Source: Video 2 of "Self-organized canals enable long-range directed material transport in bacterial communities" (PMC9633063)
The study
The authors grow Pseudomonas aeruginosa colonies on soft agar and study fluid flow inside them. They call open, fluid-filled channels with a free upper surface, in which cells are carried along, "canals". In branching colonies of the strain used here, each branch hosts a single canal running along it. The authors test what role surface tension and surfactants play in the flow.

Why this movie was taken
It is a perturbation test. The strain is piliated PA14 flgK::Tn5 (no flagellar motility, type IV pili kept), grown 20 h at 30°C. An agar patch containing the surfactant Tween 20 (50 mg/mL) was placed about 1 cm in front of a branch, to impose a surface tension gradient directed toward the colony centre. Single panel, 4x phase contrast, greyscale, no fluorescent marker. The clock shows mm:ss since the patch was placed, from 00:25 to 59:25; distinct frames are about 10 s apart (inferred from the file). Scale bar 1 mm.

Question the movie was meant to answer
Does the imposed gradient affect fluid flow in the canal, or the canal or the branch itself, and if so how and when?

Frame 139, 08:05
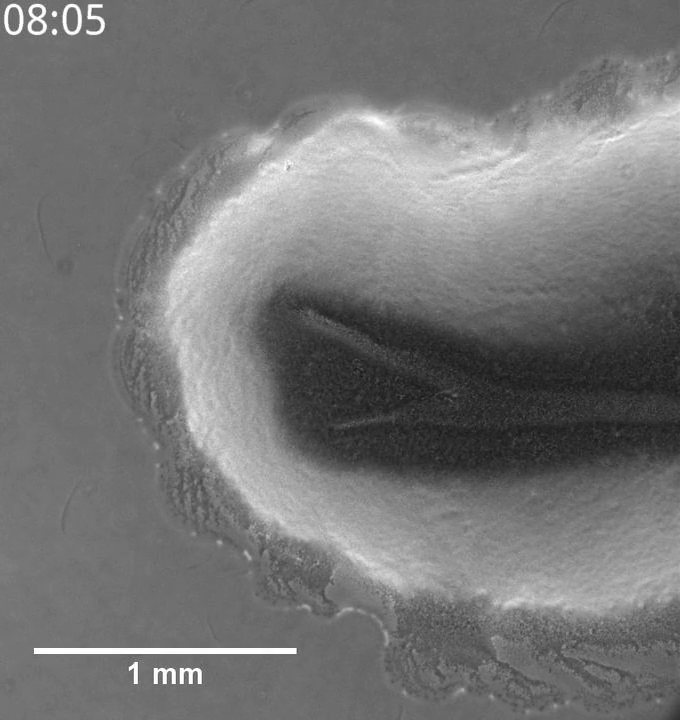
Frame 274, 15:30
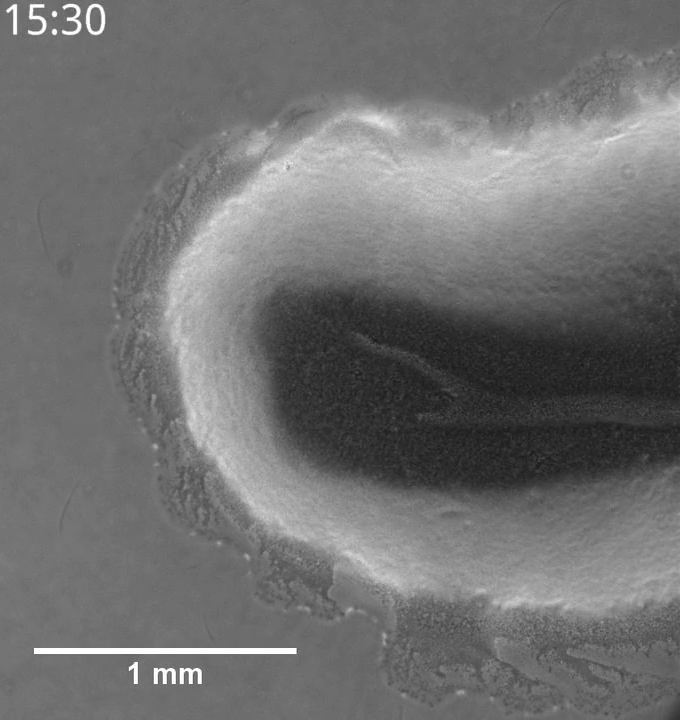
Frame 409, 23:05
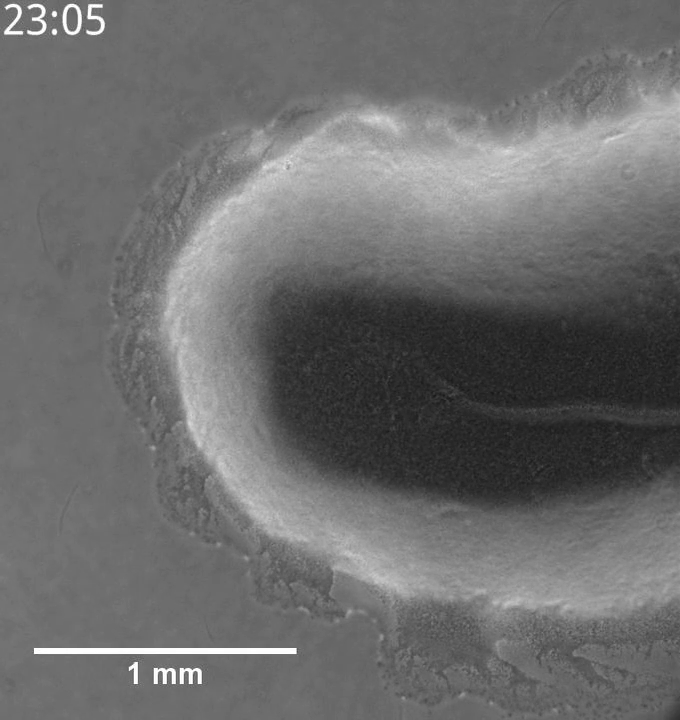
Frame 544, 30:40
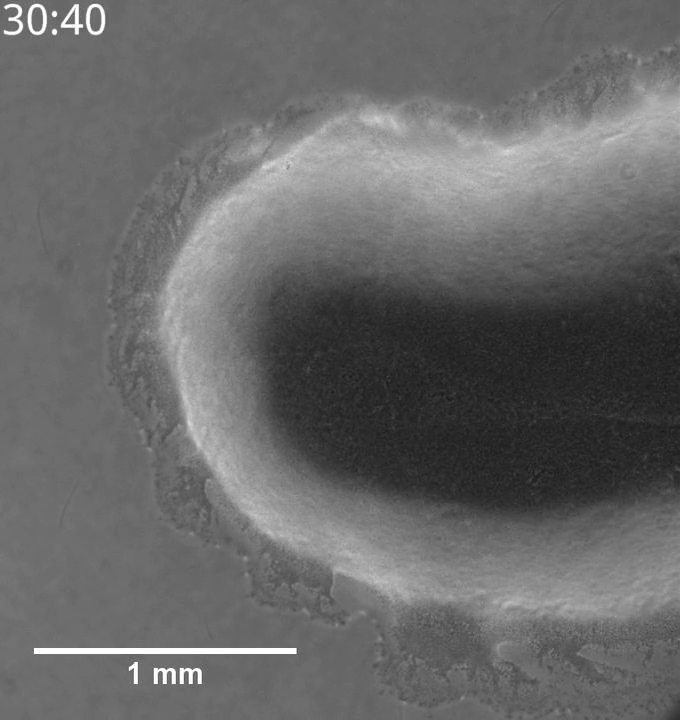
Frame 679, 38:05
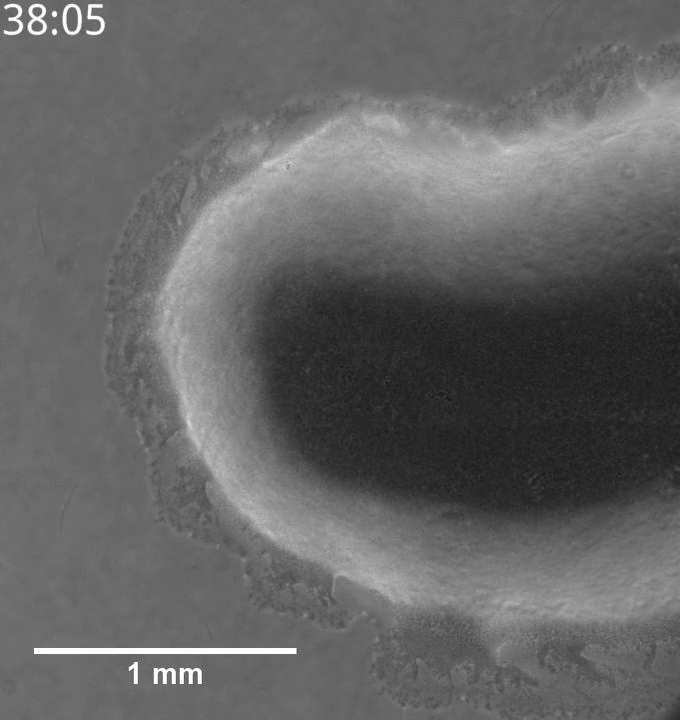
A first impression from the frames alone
Canal narrows in steps, each as a front passes. Seen: the trunk's upper margin steps inward during the front at about 9-12:30, its lower margin near 16 min and its upper margin near 18:45; the upper arm collapses after about 18 min when a front reaches it, and further narrowing accompanies the front of 23-27 min. Steady loss of surface pull would predict smooth narrowing. Inference: each front delivers cells or film into the groove, and flow must clear them; when clearing is weak, each passage leaves a permanent loss. The rhythm would then be part of how the canal fails and, in untreated branches, a load that the canal normally survives.

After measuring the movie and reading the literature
Passing colony waves narrow a canal in steps
In one surfactant-challenged bacterial colony branch, a wave crossed the dense cell layer about every 7-8 minutes, and at 4 of 4 measured wave passages the canal wall on that side moved inward by about 4-15 micrometres, although the canal also narrowed between waves, partly recovered on one side, and finally closed mostly between waves.

What cannot be claimed comes first. This is one branch of one colony with four measured wave passages. Cause was not tested: the non-piliated control, flow speed, cell-layer height and a fast movie of an untreated branch are all missing. One test went against the idea: position by position, the time of the wall step did not follow the front reliably.

A canal in a Pseudomonas aeruginosa branch is a groove of flowing cells between two dense, nearly static banks. After Tween 20 is placed ahead of the branch, the authors report only that flow gradually ceases and the canal slowly retracts. At 10 s resolution the closure is uneven.

Difference images show thin fronts crossing the banks toward the tip at about 5 um/s, 7-8 min apart, with separate timing on the two sides. They continue to about 55 min, long after the canal has gone. Similar arcs appear in 1 of 4 other movies, an untreated branch, so Tween is not needed for fronts.

At 4 of 4 measured passages the same-side wall moved inward, by medians of 4-15 um, whether measured by brightness or by extent of flickering material; the inward rate exceeded all shifted-time controls. Fronts on the other bank gave mostly smaller or outward moves. Drift and lawn brightness change are too small to explain this.

Other measurements limit the story. Fronts hold about half of upper-wall narrowing and, by flicker, about 70% of lower-wall narrowing before 22.5 min; the rest is gradual. The lower wall drifted back after its steps, and by brightness its net change was only 6 um, so the losses are not simply permanent. The far end of the upper arm closed before its upper front came, and the last trunk stretch closed smoothly, mostly between fronts. Fronts pace part of the failure and are not required for it.

Lawn texture shows no lasting shift beyond quiet intervals, which favours infilling at the edge over sliding of the bank. Whether fronts deliver cells, push the wall, or lift cells that weak flow cannot clear is unknown.

The waves are a known kind: PMC13299615 describes pilus-driven waves in P. nitroreducens and comparable ones in PA14. A 2024 Nature Physics paper it cites could not be opened. What I did not find in print is the link between such fronts and a canal wall. The next test is the same challenge in flgK pilA, which also forms canals.

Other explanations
1. Optical artefact: the front alters lawn brightness or height so the dark rim shifts without real narrowing. Against: lawn grey changes by 0.2-1.6 levels from 1 min before to 1 min after and the flicker edge steps too. For: the two measures disagree in size for L2 (4.3 vs 11.4 um). About 10%. 
2. Smooth surface-tension decline with chance coincidence. Against: shift null and side control, though with only 4 events. As sole cause about 8%; as co-cause almost certain, given the between-front narrowing. 
3. Reverse causation, narrowing launches fronts. Against: fronts span the lawn and continue to about 55 min after closure. About 3%. 
4. Reversible swelling or elastic push during the wave. For: opposite wall moves outward at U1, lower wall drifts back after L1 and L2. Against: no lasting texture displacement, which does not exclude a transient one. About 40%, overlapping with the best explanation. 
5. Fronts deliver film or cells into the groove (first reader). Untested. About 25%. 
6. Tween causes the waves. Against: fronts in an untreated branch. A change of rhythm by Tween cannot be judged.

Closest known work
Nearest opened: PMC13299615, pilus-driven waves in P. nitroreducens biofilms, period 2-7 min, with comparable weak waves in PA14 lost in pilA/pilB mutants. Same: periodic fronts in dense piliated Pseudomonas. Different: no canal or effect on an open channel in the passages read. Left as new: the timing between fronts and canal-wall movement. It cites Liu, Li, Wang and Wu, Nature Physics 2024, on mechanical spiral waves (P. aeruginosa per its text), which I did not find in PMC and could not open; it might mention canals. PMC9633063 (source, passages read): slow retraction only. PMC9629828 (opened): commentary, no waves. PMC4613199 (not opened): surfactant film flow in B. subtilis; no link seen in the abstract opening.

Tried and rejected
Half-level edges with free centring and a Viterbi tracker slipped between rims and were replaced by a flicker-centred tracker. The first displacement script failed and was redone with a recovered positive-control shift. Point-by-point step timing came out weak. The automatic arm tip is false near 10.6-11.3 min, where a front crosses. Recovery in untreated branches could not be tested: fronts are aliased at 5 min sampling. No clear fronts were seen in Figure 3-video 2.

